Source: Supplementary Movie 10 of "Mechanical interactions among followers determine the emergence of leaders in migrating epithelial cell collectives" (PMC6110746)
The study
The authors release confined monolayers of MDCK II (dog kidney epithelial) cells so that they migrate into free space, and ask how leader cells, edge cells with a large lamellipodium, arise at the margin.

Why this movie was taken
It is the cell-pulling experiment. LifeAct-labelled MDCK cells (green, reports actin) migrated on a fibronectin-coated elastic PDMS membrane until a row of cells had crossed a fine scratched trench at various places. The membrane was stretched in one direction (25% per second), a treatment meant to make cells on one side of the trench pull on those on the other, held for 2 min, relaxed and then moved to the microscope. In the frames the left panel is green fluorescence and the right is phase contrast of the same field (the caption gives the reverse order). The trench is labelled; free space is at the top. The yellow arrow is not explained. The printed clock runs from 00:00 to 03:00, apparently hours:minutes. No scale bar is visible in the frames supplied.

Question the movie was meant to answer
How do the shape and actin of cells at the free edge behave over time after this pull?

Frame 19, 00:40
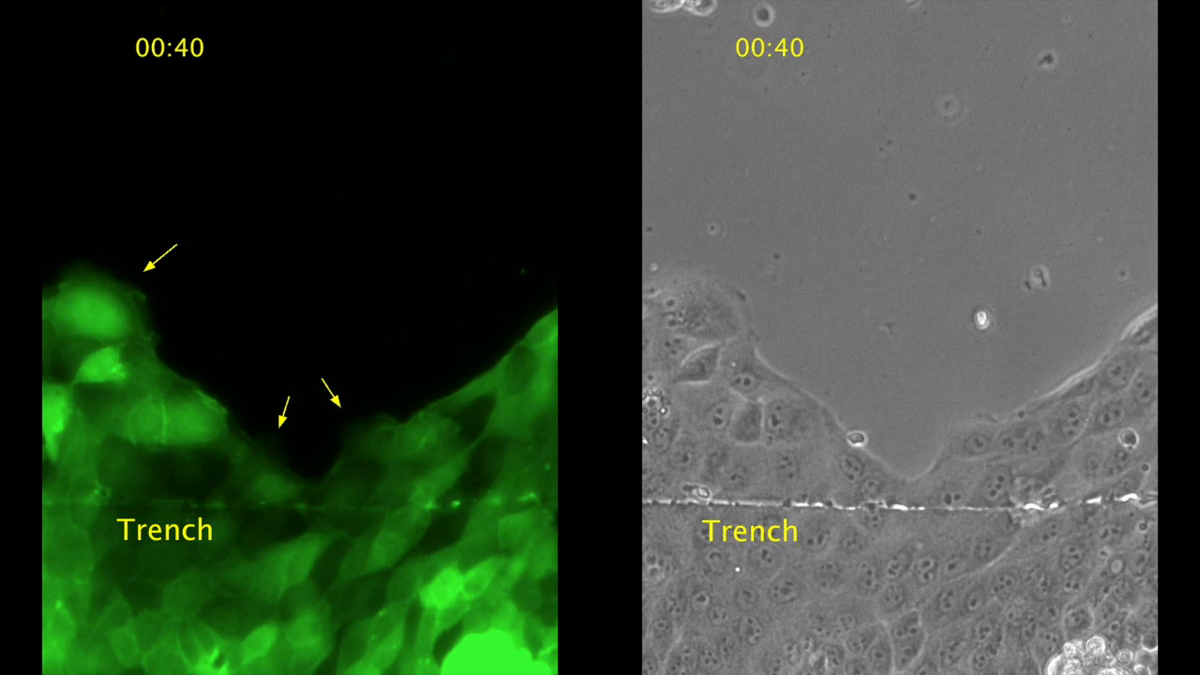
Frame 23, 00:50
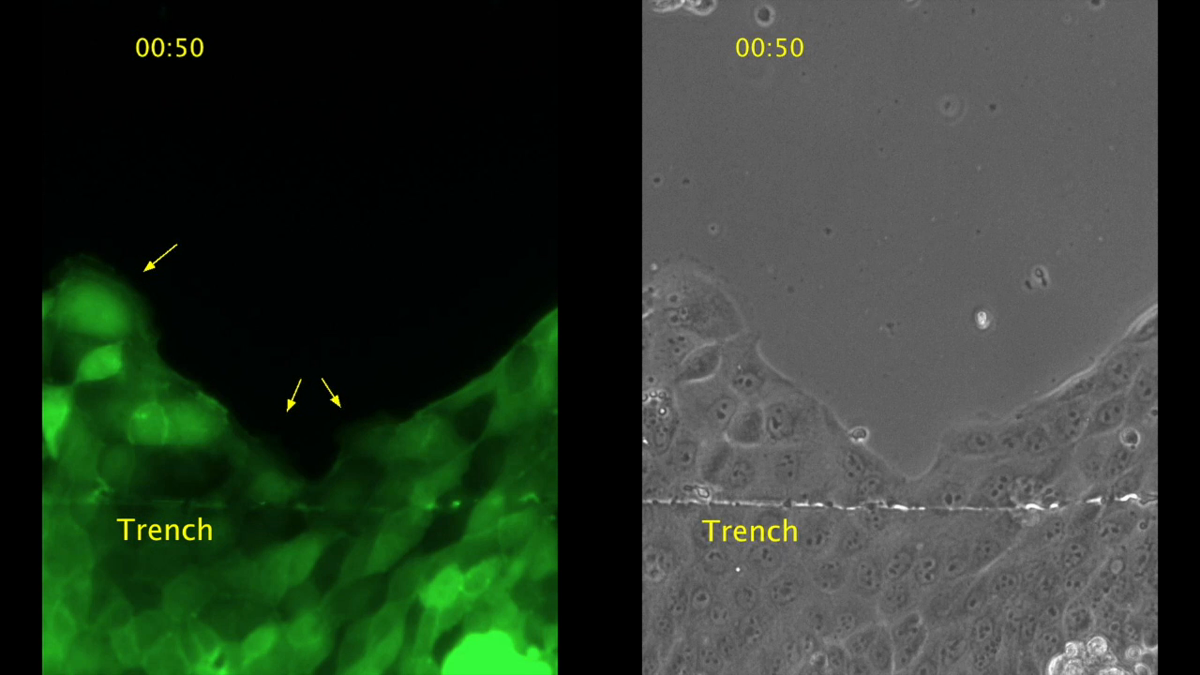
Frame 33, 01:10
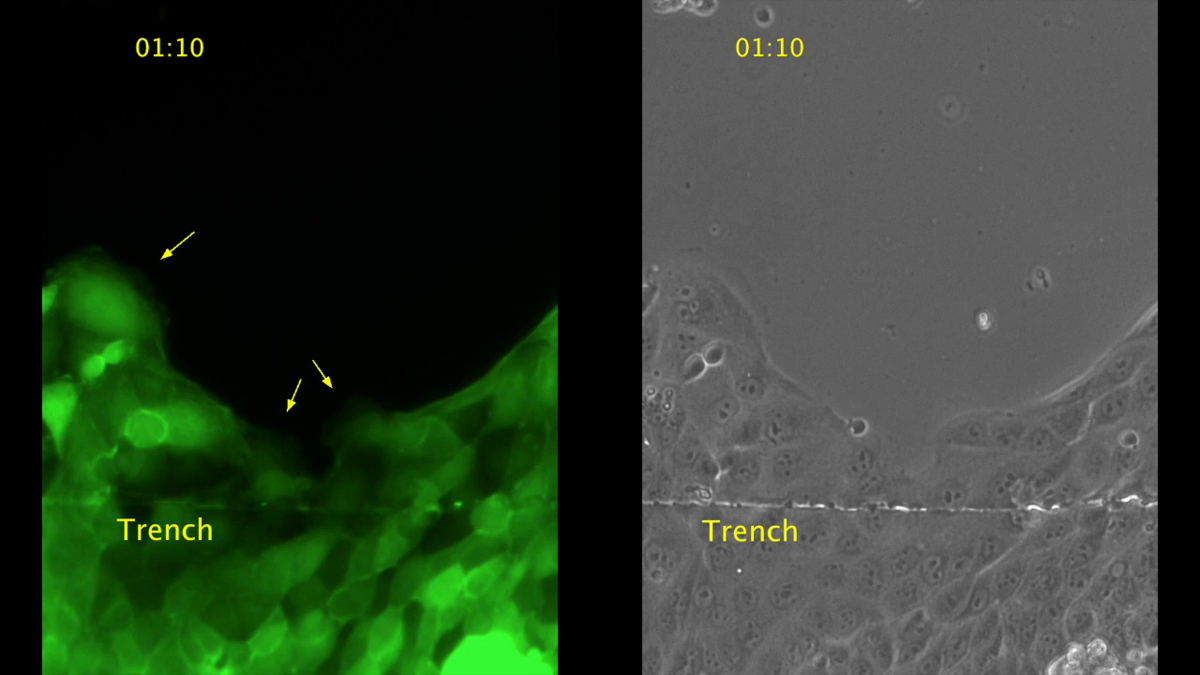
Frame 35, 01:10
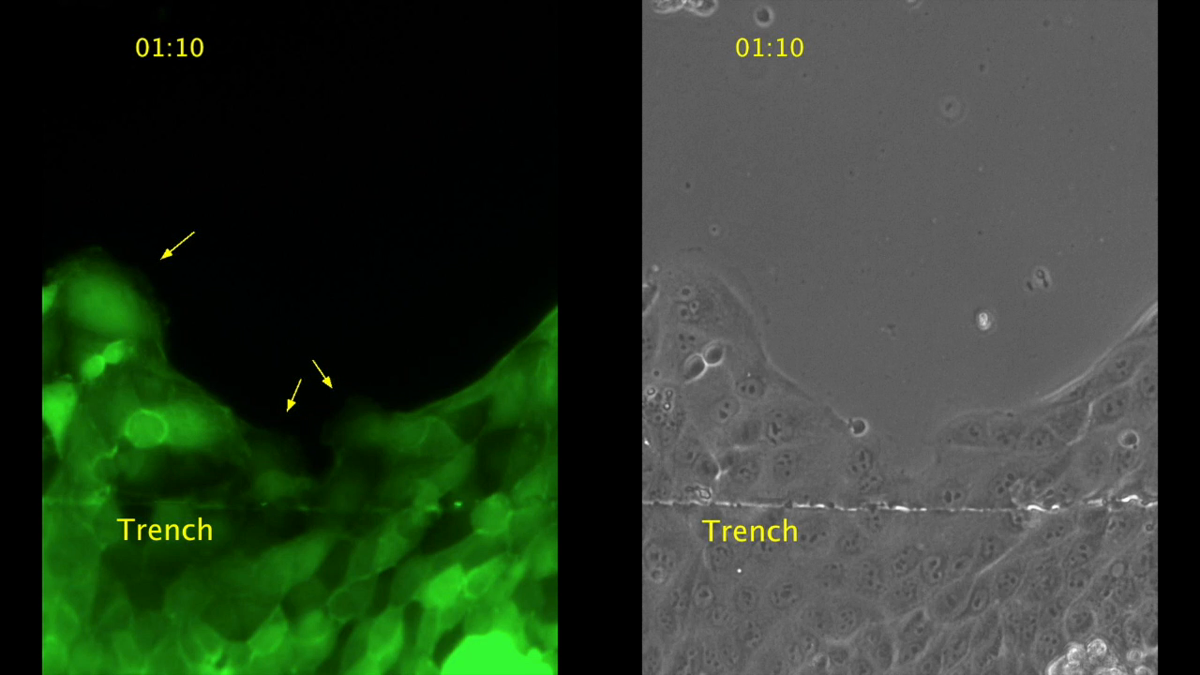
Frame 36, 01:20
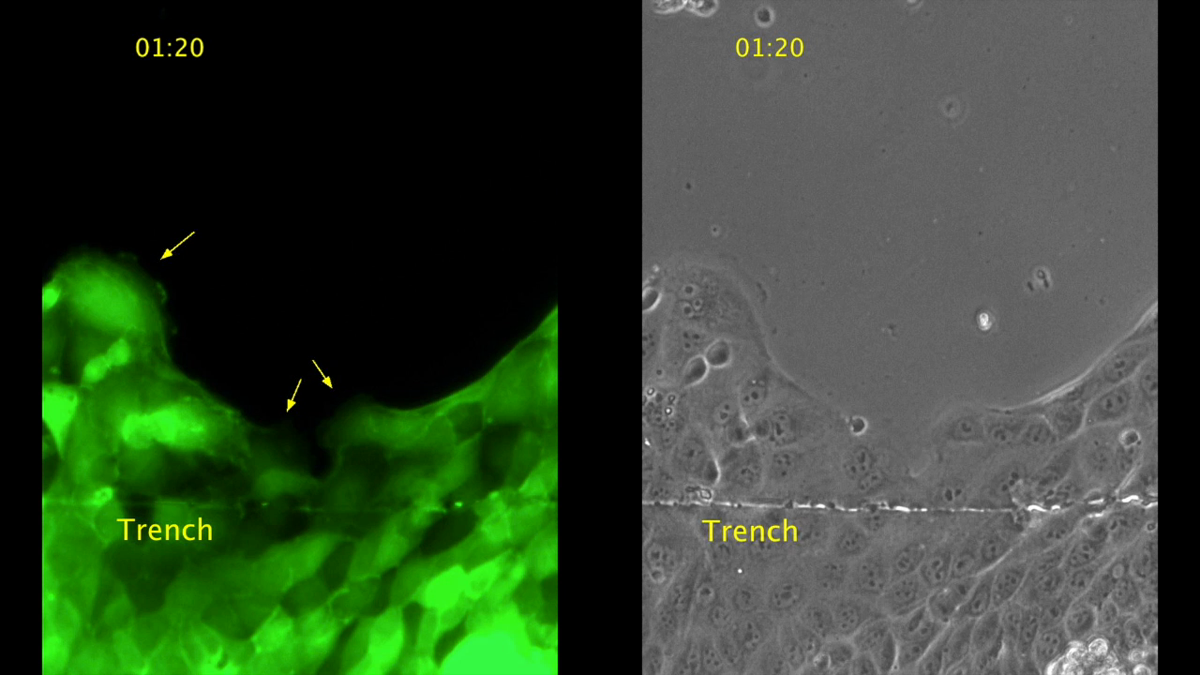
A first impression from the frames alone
A cluster of divisions begins within about an hour of the stretch. Seen: no clearly rounded mitotic cells lie in the flat sheet at 00:00. From about 00:40 cells become compact and LifeAct-bright, and paired bodies appear at 01:10 and 01:20 behind the left margin, around 01:30-01:40 behind the right margin (probable), and at 02:10 across the trench. Established: acute stretch has been reported to push G2 epithelial cells, including MDCK, into mitosis within about an hour through Piezo1. Inference: the pull may have released some cells into mitosis, an output separate from edge protrusion. The sample is small and there is no unstretched field, so ordinary proliferation remains possible.

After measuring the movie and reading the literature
Cells divide an hour after a brief stretch
In one stretched sheet of about 110 kidney cells, ten clearly divided within three hours, none of them in the first hour, but that total matches ordinary growth and there is no unstretched field to show that the stretch was the cause.

First, what is missing. Whether the stretch caused these divisions needs the same count in an unstretched or mock-handled field and before stretching. Neither exists: this is the only stretch movie, and the four others opened gave no usable rate.

The divisions themselves are real. On enlarged phase and LifeAct views of all 19 distinct images, cells behind the left margin lose their nucleoli and become compact from 00:30-00:50, one with a bright LifeAct ring, and three neighbours split at 01:10, 01:10 and 01:20. Three more split at 01:20-01:30, one behind the right margin and two across the trench. After a gap, four confident divisions and one probable follow at 02:10-03:00. So 10 confident divisions among about 110 nuclei (rough count), 0 of 10 in the first hour and 6 of 10 at 01:10-01:30; the first reader undercounted. Four lay ahead of the trench and six at or behind it. Early images have as much fine detail as later ones in which divisions are plain, so focus does not explain the empty hour.

Most measurements speak against a stretch effect or are neutral. Ten divisions in three hours correspond to a doubling time near 23 h, ordinary for MDCK (established knowledge). Treating the three neighbours as one event leaves the burst at p=0.33, from 0.03, and the empty hour at p=0.039, from 0.017. The tests were chosen after seeing the data. Divisions did not end after a peak. No cell was visibly mid-mitosis at the start; a stimulus should not remove mitoses under way, whereas a handling pause or small numbers would fit (inference). In favour, the delay of about an hour is the published one.

The source passages on pulling, and Fig. 5, deal only with protrusion and retraction; searches of the paper found no division, and the supplementary legends contain none. The effect is established elsewhere: MDCK sheets under 18% stretch show a mitotic burst at one hour, attributed to E-cadherin tension and Wee1 loss, and stencil removal gives one within 1-2 h in dense sheets only (PMC7617330). Stretched frog tissue divides about twice as fast (PMC6381790); strained quiescent MDCK do not divide (PMC5104517).

All that would be new is that a two-minute, relaxed pull suffices in a migrating sheet; I give that 10%. Verdict: observation confirmed in one field, cause and mechanism untested, known kind of effect, low interest.

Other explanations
(1) Stretch-triggered G2-to-M release, by Piezo1 or by tension on E-cadherin and Wee1 loss (about 25%). For: rounding at 00:30-00:50 and cytokinesis at 01:10-01:30 fit the published delay; MDCK under uniaxial stretch show a mitotic burst at 1 h (PMC7617330). Against: total rate looks ordinary; no control; here the stretch lasted 2 min and was relaxed, against 18% for 1 h there; low-density sheets in that paper did not respond to stencil removal, and Piezo1 activation did not lower Wee1. The movie cannot separate Piezo1 from E-cadherin. (2) Release of G2 cells by spreading into free space (about 10%). For: stencil removal gives a burst at 1-2 h in dense MDCK. Against: here release came earlier, at an unstated time, so the clock does not match simply. (3) Handling or temperature pause and recovery: part of the best explanation, general knowledge, untested. (4) Focus or contrast hiding early mitoses: unlikely (under 5%, a share of the best explanation), since early contrast is as good or better. (5) Extrusion or death mistaken for division: not for the 10 confident events, which show two apposed daughter bodies; bright bodies at the right margin from 02:10 look extruded and were not counted.

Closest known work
PMC7617330 (opened, passages read) is nearest: MDCK; 18% uniaxial stretch for 1 h gives a burst of mitoses, as does stencil removal within 1-2 h, in dense sheets with G2-held cells. Same cell type, stimulus class and delay. Differs: dense sheets, sustained stretch, fixed phospho-histone staining, controls, many fields; here a 2-min relaxed pull, a trench and a migrating sheet, one field, no control. What is left as new is only the brief, relaxed stretch in a migrating sheet, and that is not shown to have an effect. Gudipaty et al. 2017 (stretch, Piezo1, rapid division): not opened, not in the open collection under the id tried; known here only through PMC7617330. PMC6381790 (opened, passages): stretched Xenopus tissue, 6.47 against 3.22% dividing per hour, an early transient. PMC5104517 (opened, passages): strained quiescent MDCK reach S/G2 but do not divide, a counter-case. PMC12571905 (abstract only) restates the stretch-Piezo1-division link.

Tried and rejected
Early focus loss as the reason for the empty first hour (rejected). The apparent cleft below the trench label at 01:30 (a border). Baseline mitotic rate from Movies 1 and 2: rounded bodies persist and look extruded, division not resolved, no rate claimed. Cell density per area, to test the low-density prediction: no scale bar in the movie and the Fig. 5 bar could not be transferred with confidence, so dropped. Map of divisions against distance from the trench: only 10 events, so only the side was counted (4 ahead, 6 at or behind). Gudipaty 2017: not available. FUCCI or Piezo1 tests: cannot be done on this movie.

